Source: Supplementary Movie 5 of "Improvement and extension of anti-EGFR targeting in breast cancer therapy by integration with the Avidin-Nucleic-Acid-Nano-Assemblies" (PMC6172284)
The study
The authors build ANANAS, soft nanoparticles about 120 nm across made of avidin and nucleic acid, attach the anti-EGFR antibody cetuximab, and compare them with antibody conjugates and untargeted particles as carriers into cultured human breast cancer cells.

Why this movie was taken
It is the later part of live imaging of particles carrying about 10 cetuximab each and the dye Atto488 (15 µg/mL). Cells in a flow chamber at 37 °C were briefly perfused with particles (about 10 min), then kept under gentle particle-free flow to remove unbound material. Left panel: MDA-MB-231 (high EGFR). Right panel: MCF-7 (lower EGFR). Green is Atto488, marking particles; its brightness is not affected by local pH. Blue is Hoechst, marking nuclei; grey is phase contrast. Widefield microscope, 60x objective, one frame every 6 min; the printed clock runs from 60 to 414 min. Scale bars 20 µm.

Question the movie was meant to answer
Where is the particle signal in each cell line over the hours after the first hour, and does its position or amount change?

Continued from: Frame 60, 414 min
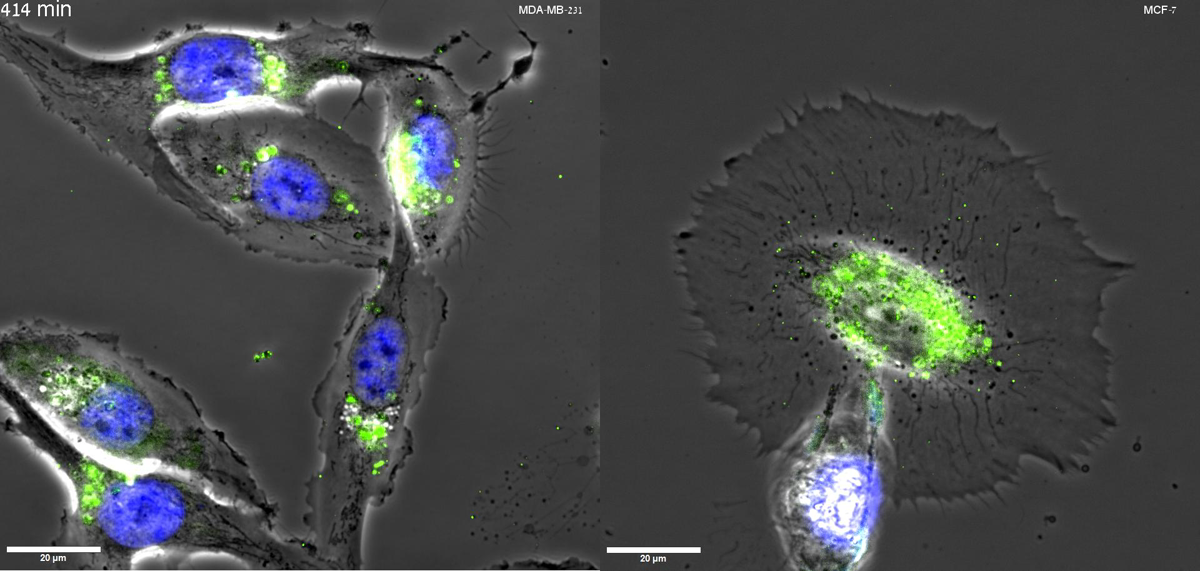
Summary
Cetuximab on the particles should bind EGFR and carry them into endosomes, which motors deliver toward the nucleus. In a companion recording, untargeted particles leave both lines almost unlabelled, so uptake depends on the antibody. By 60 min, much of the single load already appears internalised. The large MCF-7 cell holds scattered peripheral puncta plus ring-like perinuclear bodies; MDA-MB-231 cells hold fewer puncta and small clusters.

Between 60 and about 144 min the load gathers inward, probably by dynein transport. The MCF-7 cell forms two juxtanuclear caps, which join into a collar by about 222 min and persist to 414 min. The crawling MDA-MB-231 cell forms a cap by 114–120 min that tightens at 168–186 min, splits from 192 min and regroups by 258 min, so clustering is at least partly reversible. The upper apposed MDA-MB-231 cell is slower, brightening around its nucleus mainly from about 258 to 312 min.

Later, cell shape strongly affects the apparent distribution. One MDA-MB-231 cell rounds by 324 min, then respreads with load. Another detaches at 306–312 min, and the contracted MCF-7 neighbour probably dies at 294–300 min.

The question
In both lines the particles move from scattered to mostly perinuclear vesicles and stay there (compare 60, 186 and 414 min). In the large MCF-7 cell the signal outside the perinuclear region falls from about 28% at 60 min to 5% by 144 min.

Amount is answered only partly. Surviving cells show no obvious large loss. The large MCF-7 cell's displayed signal instead roughly doubles over the movie, and after 144 min the few outlying puncta cannot supply the gain. Its individual peripheral puncta do not brighten, so a general brightness change is unlikely. Concentration of dim cargo, a thicker centre or autofluorescence could contribute, as could dye unquenching: densely labelled proteins can brighten as proteolysis frees their dye [PMC4273092]. In the MDA-MB-231 field, a jump at 348–354 min affects several cells and the lifeless fragment together, so it is probably an imaging change. Small recycling or degradation could be missed, and one bright MCF-7 cell cannot rank the lines. No nucleus clearly fills with signal, but widefield cannot exclude particles above or below the MCF-7 nucleus, which the collar overlaps at 354 and 414 min. Late endosomes or lysosomes remain likely but unmarked destinations; crosslinked EGFR reaches them with another antibody combination [PMC6970994].

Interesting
Particle clusters form and separate in MDA-MB-231 cells (186–258 min), and a bright and a dim vesicle meet, then part in reversed order (372–414 min). This suggests docking or passing without complete fusion; moderate confidence. Faster confocal imaging with Rab7 and LAMP1 reporters, plus two particle colours loaded in succession, would separate docking from content mixing.

Hoechst fades in both MCF-7 cells, vanishing from the large one's nucleus by about 108–120 min, while MDA-MB-231 nuclei stay bright. Other MCF-7 cells in companion recordings keep their Hoechst for an hour under more frequent imaging, which argues against simple bleaching. The neighbour's nucleus brightens again as it contracts and dies. ABCG2 exports Hoechst in other cells [PMC5381900], and a failing pump would fit, but compaction, cell thickness or unequal loading could also explain the pattern. The fading is clear, its cause very uncertain. An ABCG2 inhibitor and a tagged histone would test this.

The departed MDA-MB-231 cell leaves retraction fibres that carry a few labelled puncta by 342 min and bead by 378 min, after the cell has gone. Cells might deposit particles this way, perhaps in migrasomes, which grow on retraction fibres [PMC5674152]; surface-bound particles left on fragmenting fibres are as likely. Deposition is fairly convincing, its mechanism speculative. A TSPAN4 reporter and acid washing before detachment could distinguish them.

